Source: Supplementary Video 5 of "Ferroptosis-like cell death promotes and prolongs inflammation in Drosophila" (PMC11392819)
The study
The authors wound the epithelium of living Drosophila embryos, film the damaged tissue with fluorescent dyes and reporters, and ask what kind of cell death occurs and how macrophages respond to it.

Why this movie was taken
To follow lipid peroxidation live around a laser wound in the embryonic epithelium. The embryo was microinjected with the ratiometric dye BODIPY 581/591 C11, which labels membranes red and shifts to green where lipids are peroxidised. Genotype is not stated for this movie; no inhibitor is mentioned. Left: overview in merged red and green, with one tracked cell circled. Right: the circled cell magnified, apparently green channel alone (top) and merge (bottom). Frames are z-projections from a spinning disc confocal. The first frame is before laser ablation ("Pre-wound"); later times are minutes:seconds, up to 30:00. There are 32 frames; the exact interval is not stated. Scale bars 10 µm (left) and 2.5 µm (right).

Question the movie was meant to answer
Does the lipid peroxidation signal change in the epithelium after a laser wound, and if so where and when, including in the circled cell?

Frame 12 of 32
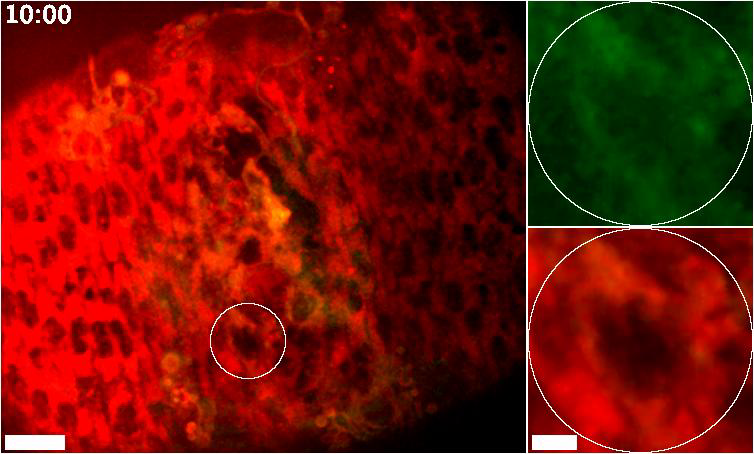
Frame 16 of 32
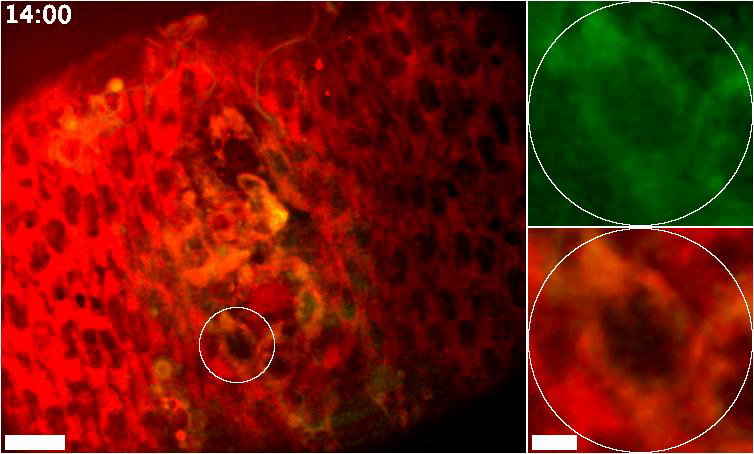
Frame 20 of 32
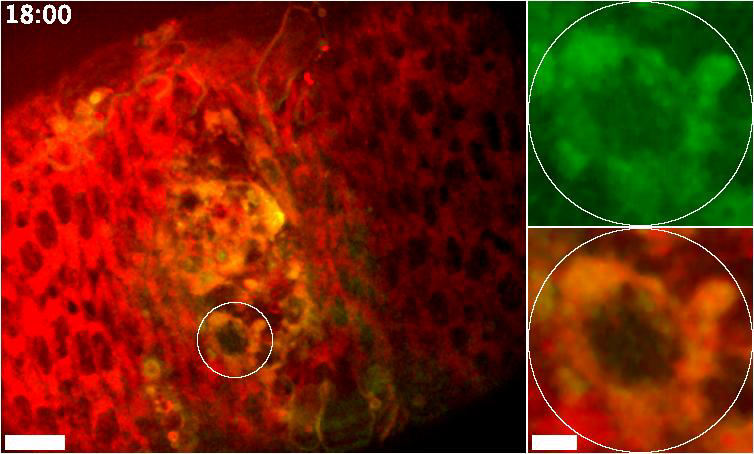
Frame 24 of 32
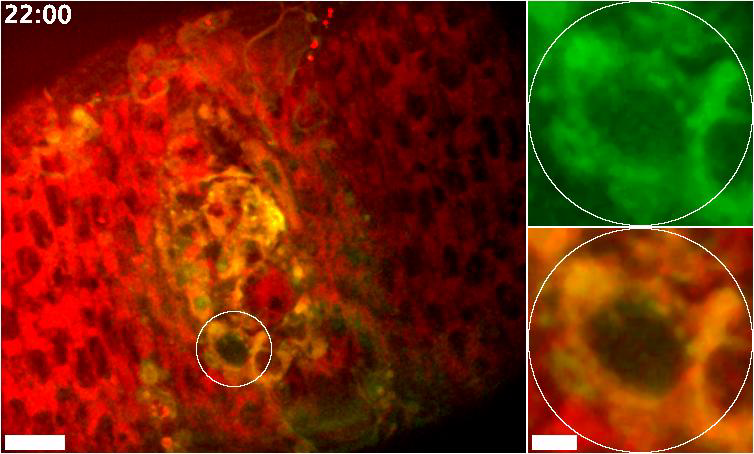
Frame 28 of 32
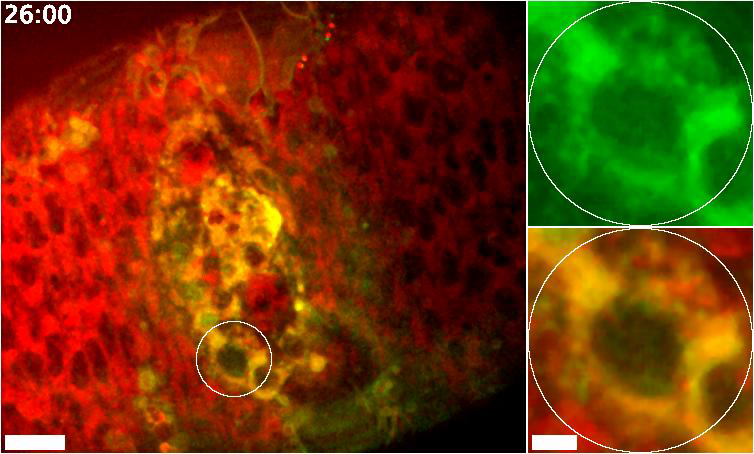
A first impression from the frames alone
A cell-like body stays rich in reduced dye while touching strongly peroxidised tissue. Seen: the body is distinct from about 10 min, partly hidden at 18 to 19 min, then enlarges, shows a dark centre like a nucleus, and keeps mainly reduced dye while its neighbours oxidise to the end. Inference: it could be an arriving macrophage or a surviving epithelial cell with stronger antioxidant defence, so peroxidation would be cell-specific and not simply set by position. It also argues that imaging light alone does not oxidise all dye in the wound. Different dye uptake or depth remains possible.

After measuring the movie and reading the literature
Two round cells stay low-oxidised in a wound
In one wounded fly embryo, two clear round cells (and a weaker third), which look like macrophages but carry no marker, show much less fat oxidation than the wound tissue around them.

The tests that would settle this finding could not be run: no movie with this dye has a macrophage marker, z-stacks or altered antioxidant genes. What follows separates what is seen from what is inferred.

Seen. In one embryo, two clear round bodies and a weaker third stay low in oxidised dye while wound tissue around them turns yellow. For the main body the displayed green fraction goes from 0.007 at 10 min to 0.077 at 30 min; the ring around it goes from 0.168 to 0.389. The circled dying cell reaches 0.435, so the measure detects oxidation. At three times tested, at most 0.34% of equal discs in the wound were as low.

Against it. The overview's green has 51 grey levels removed and clipped. Restored, the 30 min values are about 0.34 in the body, 0.49 around it and 0.27 in undamaged epithelium. The body is therefore nearer to undamaged tissue but not free of oxidised dye. At 18-19 min the contrast almost disappears (0.184 vs 0.233 at 19 min), probably under overlying material, so I cannot prove that the same body is seen before and after. Its red is 29% below the ring at 30 min, and the second body's ratio is rising at the end. It does not keep enlarging after 22 min.

Inferred. It is 8 µm across with several dark holes rather than one nucleus. Marked macrophages in two of four other movies are hole-filled, and in four of four they reach the wound by 10-14 min. A phagosome-filled macrophage is the best reading, about 75%, although the body is at the small end of their size range and its arrival was not followed. A surviving epithelial cell is the main rival.

The plainest cause is that a newcomer was not damaged by the laser. Lower dye load, depth and active antioxidant defence remain. Depth is less likely because projections are maximum ones. Active defence is untested, and I give the novel case 0.2.

The paper's plots measure epithelial cells only, and the passages I read do not mention these bodies. Its Fig. 3a heat map of another embryo shows about two small low spots, seen by eye. The nearest known work is macrophage resistance to ferroptosis in human culture with the same dye, with Nrf2 protection of fly embryonic macrophages. What is left as new is two low-oxidised bodies in one living wound. The deciding experiment is this dye with a far-red macrophage marker in z-stacks, with and without macrophage Nrf2.

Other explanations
Identity rivals:
1. Surviving or extruding epithelial cell, about 15%. For: the circled neighbour is epithelial; undamaged epithelium also has low green. Against: several holes, and no such body picked out in place before 10 min.
2. Yolk or other internal tissue, or a swollen corpse, about 10%. For: no marker. Against: the paper's imaged BODIPY corpses are strongly oxidised (Extended Data Fig. 4c), and the holes do not suit a single swollen corpse.

Cause rivals, whatever the cell (they can combine):
3. Undamaged newcomer, no special defence: about 55% as the main cause.
4. Lower or later dye load: about 20%. For: red is 29% below the ring at 30 min; injection is apical and macrophages below the epithelium are not exposed to injected annexin V. Against: displayed green is well below what that red predicts at the ring's ratio.
5. Depth or displacement: about 10%. For: no z data; oxidised material does cover it at 18-19 min. Against: spinning-disc images are maximum projections, so oxidised material above or below within the stack should show.
6. Active antioxidant defence: about 15%, untested.
7. Display artefact alone: under 5%. The floor exaggerates the contrast, but the neighbours under the same floor rise.

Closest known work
Nearest: PMC9296510 (opened). Human macrophages are relatively resistant to ferroptosis, tested with the same dye; but in culture, under RSL3 or erastin, and RSL3 did raise their lipid ROS. Left as new: two clear low-oxidised bodies inside one living wound, of unproven cell type.

PMC10067972 (opened): Drosophila embryonic macrophages use Nrf2 to limit oxidative damage; no lipid peroxidation probe in the passages returned.
PMC12827969 (opened): macrophages reduce lipid peroxide in co-cultured ferroptotic cells and may remain unaffected in the same environment; culture only.
PMC11392819 (source, opened): same dye and wound; macrophages treated as responders.
PMC8185102 (abstract only): oxidised PE guides phagocytosis of ferroptotic cells.
Searches 25-28, 35 and 36 found no report of this in a live wound; that is a limited search.

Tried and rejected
Dye-free hole: rejected, red is present, though 29% below the ring at 30 min. Chance low patch: rejected (0.12-0.34% of discs). Display scaling as the whole cause: rejected, but it exaggerates the contrast and hides early green. Single oddity: rejected, a second clear body exists. Sustained enlargement and a single nucleus: not supported. Segmentation failed before 16 min, because of clipping, and at 19 min; those values rest on hand-tracked discs. Macrophage sizing failed first and was redone. That the body argues against light-driven oxidation of all dye is true only weakly: unequal dye load was not excluded, and undamaged epithelium already makes the same point.

